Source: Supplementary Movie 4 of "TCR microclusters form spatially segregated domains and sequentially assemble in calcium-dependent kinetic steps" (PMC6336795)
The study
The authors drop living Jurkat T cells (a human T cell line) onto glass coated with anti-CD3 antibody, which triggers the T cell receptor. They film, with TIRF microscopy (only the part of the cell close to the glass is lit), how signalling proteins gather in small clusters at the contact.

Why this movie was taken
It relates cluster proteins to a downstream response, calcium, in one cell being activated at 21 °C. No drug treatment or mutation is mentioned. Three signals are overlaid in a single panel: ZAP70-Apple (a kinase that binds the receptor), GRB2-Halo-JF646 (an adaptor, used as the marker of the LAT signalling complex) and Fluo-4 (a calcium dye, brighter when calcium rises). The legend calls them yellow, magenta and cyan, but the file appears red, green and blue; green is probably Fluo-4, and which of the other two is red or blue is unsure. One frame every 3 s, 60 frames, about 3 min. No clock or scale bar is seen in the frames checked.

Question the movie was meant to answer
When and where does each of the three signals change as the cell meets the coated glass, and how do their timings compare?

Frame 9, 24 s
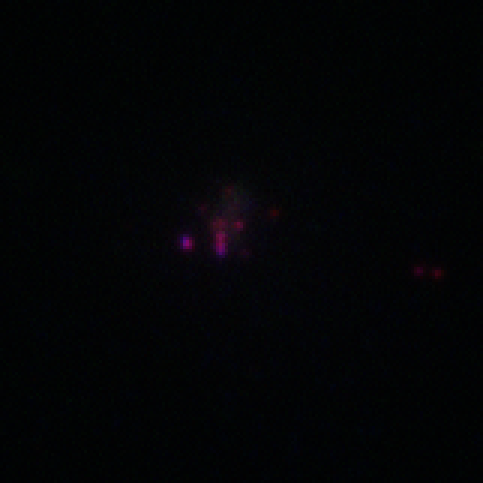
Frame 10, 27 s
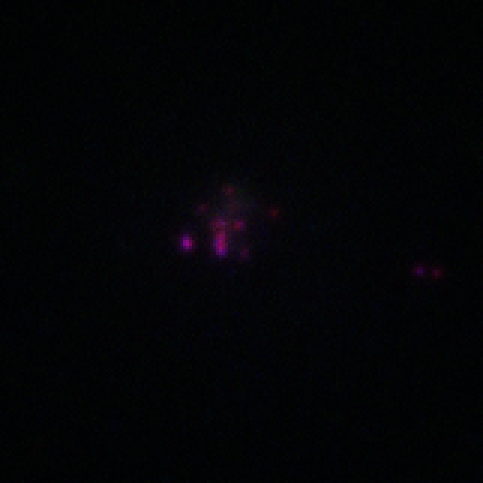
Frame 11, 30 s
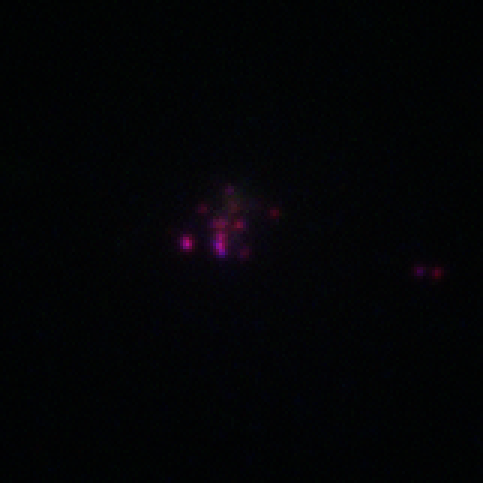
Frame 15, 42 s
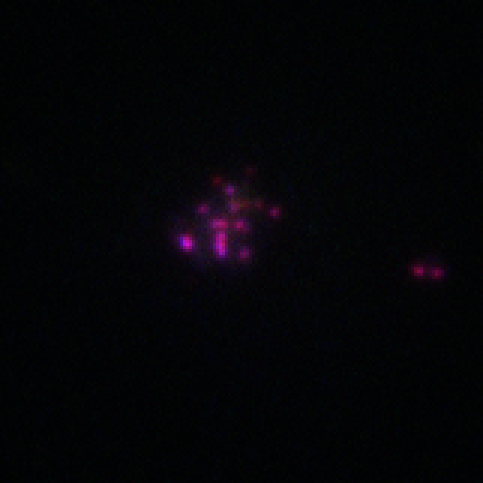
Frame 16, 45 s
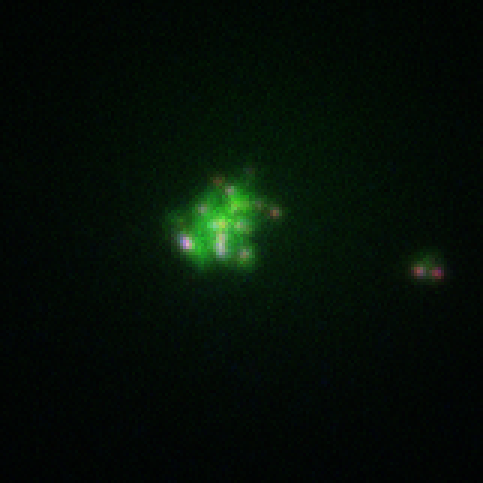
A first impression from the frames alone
All-or-none calcium firing from a small set of clusters. Seen: Fluo-4 goes from near background at 42 s to bright at 45 s in the main contact, the distant contact and the body glow, with only a small contact and roughly 15 puncta present and no matching step in ZAP70 or GRB2. Known: PLCγ1 at LAT makes IP3, and IP3-receptor release is regenerative. Inference: the cell integrates slow cluster growth to a threshold, then fires in under 3 s. The signal shows no clear further step as many more clusters form, so later clusters may add little to calcium.

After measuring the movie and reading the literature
T cell calcium jumps within one frame
In the one cell filmed, signalling clusters build up slowly but the calcium signal jumps about elevenfold across the whole cell between two frames; the paper already plots this jump and suggests it marks the crossing of a threshold.

One cell, one jump: that is the whole sample. No other movie of the paper carries a calcium dye, and the tests that would establish the mechanism (many cells, sub-second imaging, calcium-free medium) cannot be run on these files.

What is seen. When this Jurkat cell lands on anti-CD3 glass, ZAP70 and GRB2 puncta brighten gradually while Fluo-4 stays dim. Between frames 15 and 16 Fluo-4 steps up in the main contact, the distant contact and the out-of-focus body, by amounts far beyond earlier frame-to-frame changes, and about ten- to elevenfold in contact and body. Red and blue show no step in the contact or body; in the distant contact they rise about two SD above their own past, on a growing trend. About 15 ZAP70 and 11 GRB2 puncta are present; the GRB2 count depends on threshold. Red leads and is taken as ZAP70.

The jump is not a camera or laser change. One unrelated object at the edge keeps its contrast, and the same measurement picks up artificial gains of 1.5, 2 and 11.

What goes against the first reader. Fixed contact pixels keep climbing, by 63% to the end, although the body stays flat. A small contact-only rise precedes the jump; it is absent from the body and could be adhesion or bleed-through.

What is untested. A cell-wide, regenerative rise downstream of LAT complexes is the natural reading, and the paper's bulk data show that calcium flux is largely lost without LAT. But a cluster threshold and a fixed delay fit one cell equally well, 'all-or-none' needs cells that fail or respond partly, and Fluo-4 near saturation could hide what later clusters add.

The paper has the point already, from this very cell. Its text describes the 'sharp vertical spike' amid gradual GRB2 growth and suggests a critical threshold, and Fig. 5a plots it. Elsewhere a sharp rise after landing is called characteristic of Jurkat cells, LAT condensates have been counted against activation, and microcluster-to-calcium lag has been measured in many cells. Only the controls and the count in this cell are added here.

A side note: the published curves resemble a small box around one cluster more than the whole synapse, and the figure's time axis implies about 2.2-2.3 s per frame instead of 3 s; both are inferences. Either way the rise takes less than about 3 s. The finding is real but already reported, so it scores low.

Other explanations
1) Laser, exposure or display change. Tested and rejected: the edge object is unchanged, and the measure detects injected gains of 1.5 and more. Rests on 1 object. About 0.01.
2) Cell settling into the lit layer. Against: the out-of-focus body jumps about tenfold in the same frame with no comparable step in red or blue. About 0.01 for the jump; about 0.6 for much of the later climb in contact pixels.
3) Fixed delay after contact rather than a cluster threshold. Fits one cell as well. About 0.4.
4) Calcium entry or ryanodine-receptor/NAADP microdomains as first trigger; described in T cells; not testable at this frame rate. About 0.15.
5) Reporter making a smooth rise look abrupt. Fluo-4 can flatten the top but hardly sharpen the onset (established knowledge). About 0.05.
6) Small step in the distant contact's red and blue (about 2 SD) as bleed from Fluo-4: cannot be excluded, does not affect the conclusion.

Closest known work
Nearest: PMC6336795 (source, opened): same cell, same jump, same threshold reading. Left as new: only the gain control, the same-frame jump in the distant contact and cell body, and the puncta count in this one cell.
PMC4643230 CalQuo (passages opened): Jurkat cells landing on coated glass with Fluo-4 show a 'characteristic sharp increase in fluorescence followed by a slow decrease'; landing-to-trigger time measured. Same response; no clusters imaged in the passages read.
PMC9718779 (passages opened): 45-75 LAT condensation events within 12 min, possibly fewer, accompany NFAT translocation. Same counting idea; primary T cells, single pMHC, NFAT readout.
PMC11703918 (passages opened): lag from TCRzeta microcluster to GCaMP6s calcium onset in many Jurkat cells, shortened by CD28.
PMC7870797 (passages opened): review restating recruitment then calcium flux.
PMC5411426 (passages opened): review; microdomains, amplification over 5-10 s, then global rise.
PMC4378308, PMC13643308: search abstracts only, not opened.

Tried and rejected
Gain or laser step: rejected, with injected gains and empty-place controls. Spliced or repeated frames: red and blue continue through the step. Wave across the cell: none resolvable; all 3 regions jump in the same frame. Body-wide rise before the jump: not beyond scatter. Bleed-through as the whole pre-jump rise: undecided. Movie 5 as a repeat: no calcium dye.

